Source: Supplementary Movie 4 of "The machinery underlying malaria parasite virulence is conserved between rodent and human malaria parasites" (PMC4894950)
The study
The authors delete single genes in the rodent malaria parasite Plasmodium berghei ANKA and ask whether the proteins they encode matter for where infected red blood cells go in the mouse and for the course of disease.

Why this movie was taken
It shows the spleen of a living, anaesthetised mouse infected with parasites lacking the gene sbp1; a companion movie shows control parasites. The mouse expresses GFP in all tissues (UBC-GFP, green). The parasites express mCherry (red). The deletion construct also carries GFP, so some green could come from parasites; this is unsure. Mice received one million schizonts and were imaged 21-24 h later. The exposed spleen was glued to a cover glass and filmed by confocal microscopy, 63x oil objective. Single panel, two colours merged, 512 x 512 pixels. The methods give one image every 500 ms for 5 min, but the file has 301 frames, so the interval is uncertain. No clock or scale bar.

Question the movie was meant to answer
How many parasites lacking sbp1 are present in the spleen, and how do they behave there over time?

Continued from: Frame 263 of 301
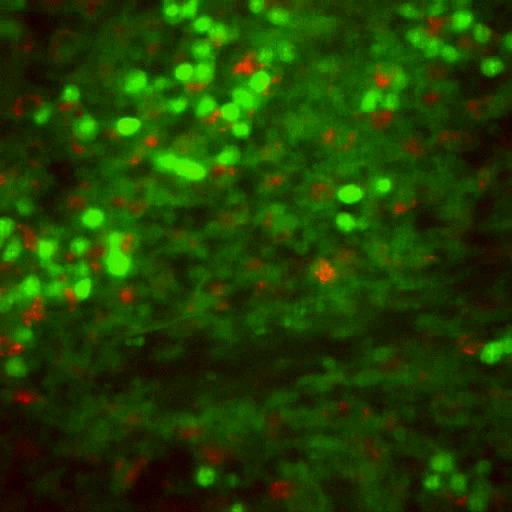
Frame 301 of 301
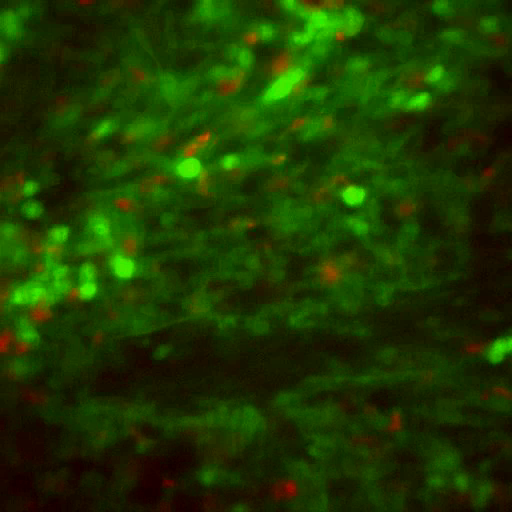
The infected cells stay held to the end, giving about 150-300 s of observed retention at 0.5-1 s per frame, but the spleen now settles at a different depth. After the jolt at frames 269-270 a sharper, neighbouring level is in focus at 271-272, and from frame 274 the view between jolts stays close to the level earlier jolts exposed. Jolts continue about every 3.4 frames, the last across frames 300-301.

The slow change lets cells be matched across depths. One lobe of the elongated body remains as the compact GFP-bright cell beside the paired mCherry signal, so the "second layer" is probably the adjoining depth of the same cell group, not a separate retained population. The notched cell loses its arm while its round body keeps the parasite, again favouring two cells. About two-thirds of the parasites followed since frame 42 can still be recognised at frame 295; the rest are more likely out of focus than gone.

At frame 291 another bright, slanted mCherry body lies at the upper edge of the widened dark band, absent at 290 and 292, so infected cells probably still flow through it. The granular cluster stays put but defocused, so rupture cannot be judged. No uptake or release is visible. Retention is clear; its dependence on SBP1 needs the control.

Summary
The spleen filters blood through macrophage-lined red pulp, where altered red cells can be trapped or engulfed. *P. berghei* schizonts normally limit this exposure by adhering in lung and fat, although some accumulate in the spleen too [PMC2947991]. In *P. falciparum*, SBP1 helps deliver an adhesin to the red cell surface [PMC5061513], so its loss here might send more infected cells through the filter.

At frame 1, roughly 60 mCherry-positive parasites already lie among GFP-positive leukocytes and stroma. All 83 mCherry spots that could be followed from frame 42 are still in place at frame 263 (roughly 130-260 s at 0.5-1 s per frame), and the leukocytes barely move either. The tissue is jolted about 50 times, probably by breathing, first every 11-12 frames and at the end every 3-4, yet cells return to the same neighbours. After about frame 270 it settles at another depth, where about two-thirds of the spots, and the notched cell's round body with its parasite, can still be matched. Meanwhile single-frame mCherry bodies in the dark band (best at frames 31, 61, 110, 223, 256 and 291) and GFP streaks (60 and 213) show that blood cells probably flow through it. No uptake, rupture or release is visible.

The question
The movie answers this partly. Behaviour is fairly clear: most visible infected cells are retained (frames 42, 76 and 263), while a few pass within one frame (best at 110, 223, 256 and 291; one below the band at 168). Number is approximate: 40-75 mCherry-positive bodies in one optical section depending on how faint a body is counted, and jolts change the count by changing depth (frame 177). Without a scale bar, this cannot become a density. Nor can trapping, adhesion and earlier engulfment be told apart. The companion control field, counted the same way, holds about 4-14 bodies, and some of its infected cells are also held while at least one crosses the tissue over several frames. The lower control number agrees with more parasites in the spleen without SBP1. It is one field per strain, however, and parasitaemia, depth and brightness are not known to match, so several matched fields are needed.

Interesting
1. Parasites beside leukocytes. Some parasites stay against rounded GFP-bright leukocytes, including the notched cell's partner through frame 301. About 40% of upper-tissue parasites lie within roughly half a cell width of such a cell, against about 26% of random positions, so the association is modest and shared crowding could explain it. Persistence is fairly certain; its meaning is not. Macrophage and neutrophil markers, 3D stacks and a pH-sensitive parasite reporter would test it.

2. Little GFP in most parasites. Parasites passing through the dark band (frames 110, 223, 256, 291) add almost no GFP to the background, and retained ones, including the granular cluster, show little or none above their surroundings. The construct's GFP is therefore probably weak or absent at this stage, and the bright GFP cells are host cells. Confidence is fairly high. Imaging these parasites in mice without GFP would settle it.

3. Two fates side by side. Held cells and brief transits suggest that only some infected cells are captured, perhaps by stage or stiffness, or simply that vessel blood bypasses the filter. The streaks in the band share one slant, so flow probably runs toward its blunt end. Confidence is moderate that the band is perfused, low for the cause of the two fates. A plasma dye, faster imaging and stage markers would test it.

